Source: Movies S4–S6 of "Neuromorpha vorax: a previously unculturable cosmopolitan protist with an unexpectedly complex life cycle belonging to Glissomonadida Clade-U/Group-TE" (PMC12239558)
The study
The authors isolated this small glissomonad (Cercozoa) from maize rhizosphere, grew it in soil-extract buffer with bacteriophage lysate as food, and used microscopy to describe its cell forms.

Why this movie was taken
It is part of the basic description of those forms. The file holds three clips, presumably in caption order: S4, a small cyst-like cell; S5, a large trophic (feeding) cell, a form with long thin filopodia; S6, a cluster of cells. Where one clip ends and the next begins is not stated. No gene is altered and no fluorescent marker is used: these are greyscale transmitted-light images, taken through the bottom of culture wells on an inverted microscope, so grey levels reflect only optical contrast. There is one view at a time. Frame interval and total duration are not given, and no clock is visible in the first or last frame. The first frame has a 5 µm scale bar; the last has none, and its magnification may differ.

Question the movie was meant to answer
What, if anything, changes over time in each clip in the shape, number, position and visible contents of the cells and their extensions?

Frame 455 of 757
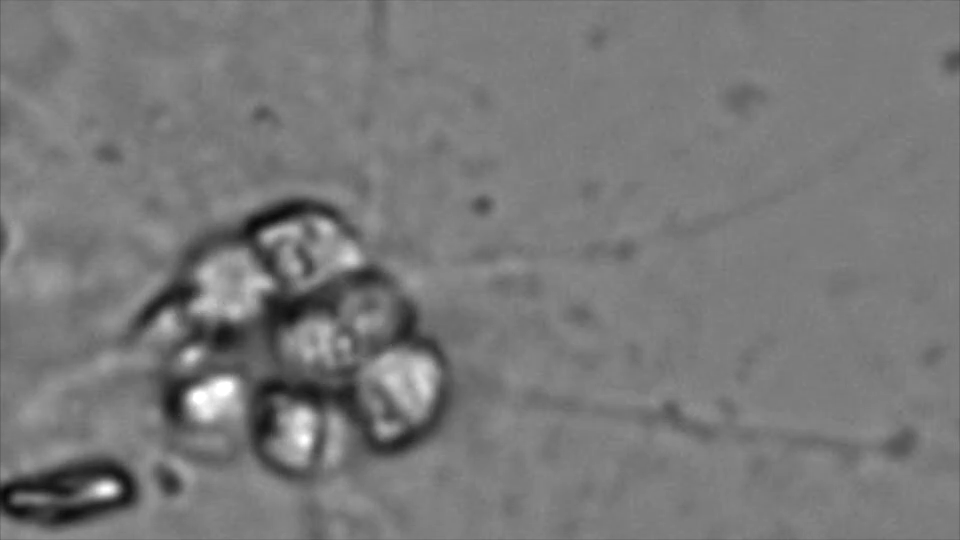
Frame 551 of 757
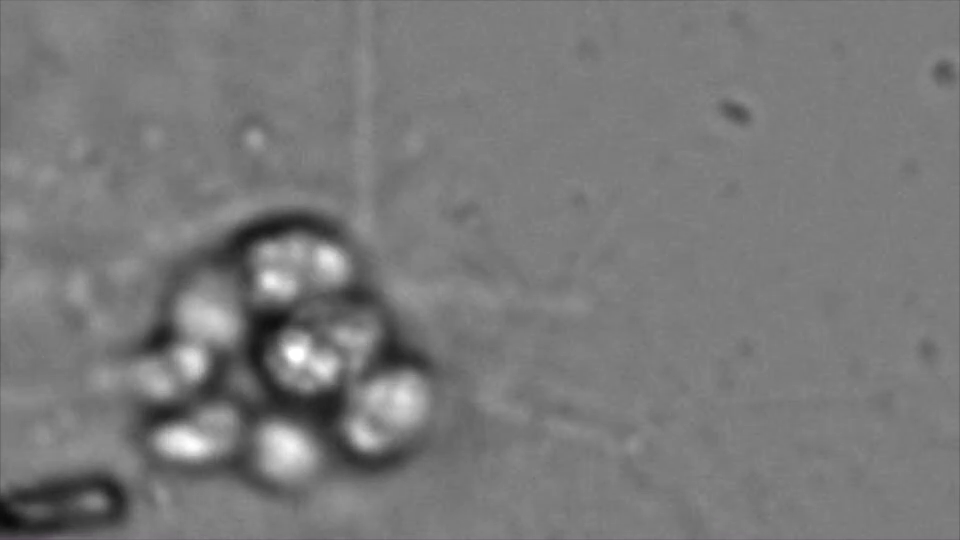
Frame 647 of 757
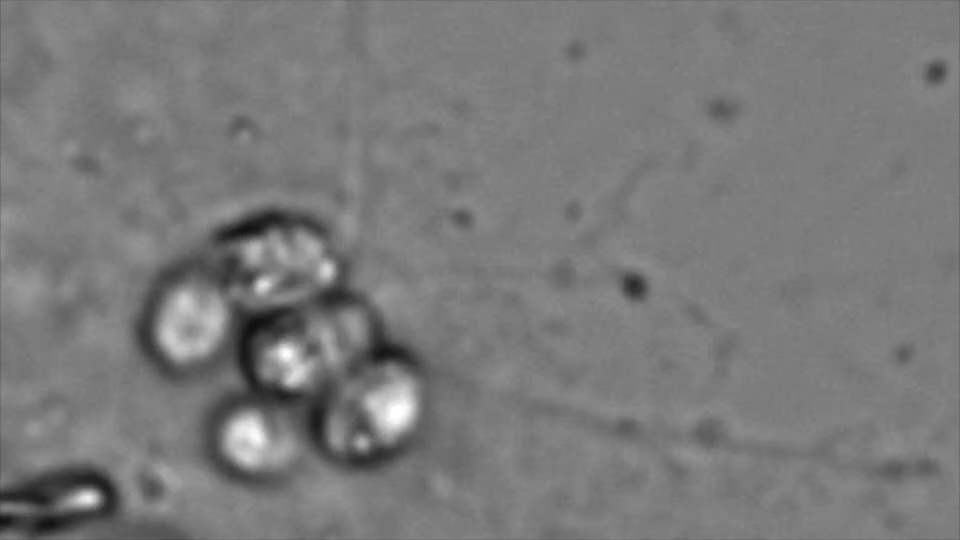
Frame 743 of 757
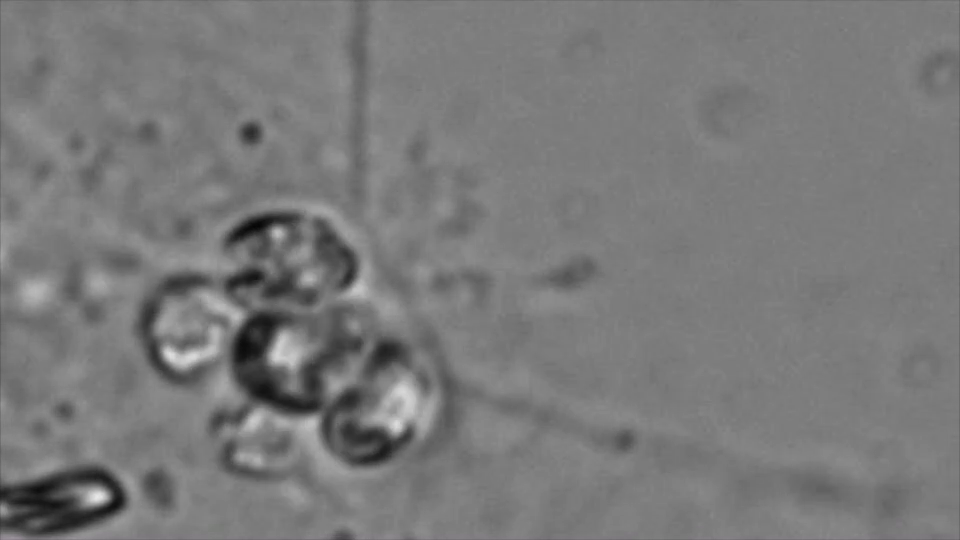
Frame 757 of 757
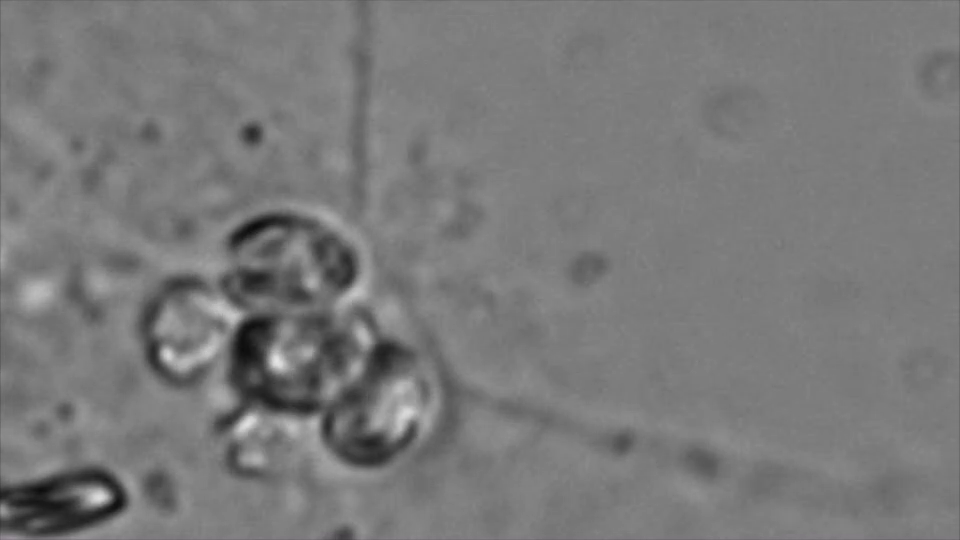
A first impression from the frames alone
Three cells leave one after another through what looks like the same exit point. Seen: at frames 497, 562 and 627 the departing cell has the same two-part form, a small round rear beside the cluster and a larger part farther out. Allowing for slight drift, the rear ball, the neck and the outer part lie in almost the same places each time. Inference: the repeated geometry suggests a fixed feature that cells queue to use, such as a pore in an unseen envelope, an adhesive track or a gap between anchored neighbours. Three unrelated crawling events would be expected to vary more. The notes describe the outflow but not its fixed location.

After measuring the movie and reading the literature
Three protist cells squeeze out at one spot
In one cluster of the soil protist Neuromorpha vorax, all three cells seen leaving narrowed to a thin neck in nearly the same place, perhaps by pushing through one opening in a soft covering that the movie does not show.

Two tests that a pore needs could not be run: staining for an envelope, and repetition in other clusters. A third, looking for an empty wall afterwards, came out negative: averaged late frames show no ring, whereas the emptied cyst in S7 shows one clearly under the same filter. That cyst is at another stage and focus, so a thin or collapsed covering could be missed.

What is seen is robust for one cluster. In clip S6, three of three departing cells take a two-lobed form, with a blurred outer lobe, a neck and a round rear lobe. The cluster drifts by about 20 px, so I registered on debris. The rear lobe then lies near (133,388), (143,390) and (146,389), a spread below 0.2 of a cell diameter. At matched early stages the necks agree within about 10 px. The rear lobe then vanishes and one elongated body leaves, so this is not cell division. The first reader's refutation, a shift of about one cell diameter, is not met.

The cause is not shown. The necks lie outside the resting edge of the cluster, so no visible neighbour pinches the cell, and waiting cells are deformed behind a stable edge. A trophic cell turning into a glider in S3 shows no such two-lobed stage. These facts favour a thin, unseen covering with one opening. Other measurements count against it. The neck moves outward by about 20 px within an exit, and in the first exit the rear lobe creeps outward too. The rear lobe straddles the resting edge, so a rigid wall will not do. The upper part of that edge is a persisting neighbour, and the lower part retreats as cells leave. Outer-lobe area dips mid-exit instead of rising steadily. An adhesive track or guidance by neighbours out of focus therefore stays open. I put the opening at about 0.45. The exits shorten, about 74, 34 and 24 frames, but three values cannot show that the first cell opens the way.

No other clip opened shows a cluster releasing cells. In S4 two daughters separate without a visible neck, with a recording gap near the end.

The paper states that cells of the cluster become cysts that release gliders, and draws this in Figure 2. It does not mention a common exit. Orciraptor, a related cercozoan, perforates algal walls from inside to leave, and Syssomonas releases many cells from one cyst. What remains new is the repeated exit site in this single cluster, an ordinary kind of event not found described for this group.

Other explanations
Fixed adhesive track or substrate contact left by the first cell: about 0.25. For: same site in 3 of 3, no ghost wall, and a neck that moves outward with the cell. Against: does not readily explain a round rear lobe that empties through a thin neck.

Gap between anchored neighbours, or an out-of-focus obstacle: about 0.15. For: the left and lower neighbours persist through all three exits and must channel movement. Against: matched-stage necks lie some 15-40 px outside the resting cluster edge, and the form is the same with one or no other inner cell left (E2, E3). Structures above or below focus are not excluded.

Independent crawling with a stretched, rear-attached body: about 0.12. For: neck moves with the cell; amoeboid cells can be two-lobed. Against: 3 of 3 at one site. With few routes out of a crowded cluster this is suggestive, not decisive.

Cytokinesis of the leaving cell: about 0.02. Against: in each exit the rear lobe disappears and one elongated body departs.

Drift, focus or splice artefact: about 0.01. Debris tracks smoothly from frame 467 on and no jump occurs in frame differences. Defocus does affect outer-lobe area.

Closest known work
Nearest: PMC12239558 (opened), the same movie; reports that cells of the cluster become cysts and release gliders. Left as new: the shared exit site and two-lobed passage in 3 of 3 exits.

PMC11822879, Orciraptor agilis, Cercozoa (opened): cells inside an alga perforate its wall from inside to leave. Same: a related flagellate leaves through a local hole. Differs: host wall, no serial exit of siblings in the passages read.

PMC7147346, Syssomonas (opened): up to 16 flagellates released from one division cyst. Differs: distant lineage, no exit site in the passages read.

PMC11358034, Strigomyxa, a vampyrellid (opened): one trophozoite leaves a digestive cyst and an empty thick wall remains. Differs: single cell, visible wall.

PMC4070682, Colpoda (search abstract only): wall rupture by an expanding vacuole.

Many cells leaving by one pore (for example chytrid zoosporangia) is recalled general knowledge, not checked in a paper here.

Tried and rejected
Phase correlation on the lower-left rod: under-corrects. Three neck finders: the first ran to the search border, the second and third work for only part of each exit. Registration before frame 467: debris spots disagree, so my earlier estimate that the first neck began 20-25 px higher is by eye only. Search for an empty envelope by averaging late frames: none. Cluster edge as proof of an envelope: not independent of the cells forming it. Outer-lobe area as a volume measure: dips mid-exit, defocus. Replicates: S1-S3 and S7-S11 sampled, no cluster release; S4 daughters separate without a visible neck, but the legend places a 25-min gap near the end. Absolute times: decoded file's frame rate unknown, so frames only.

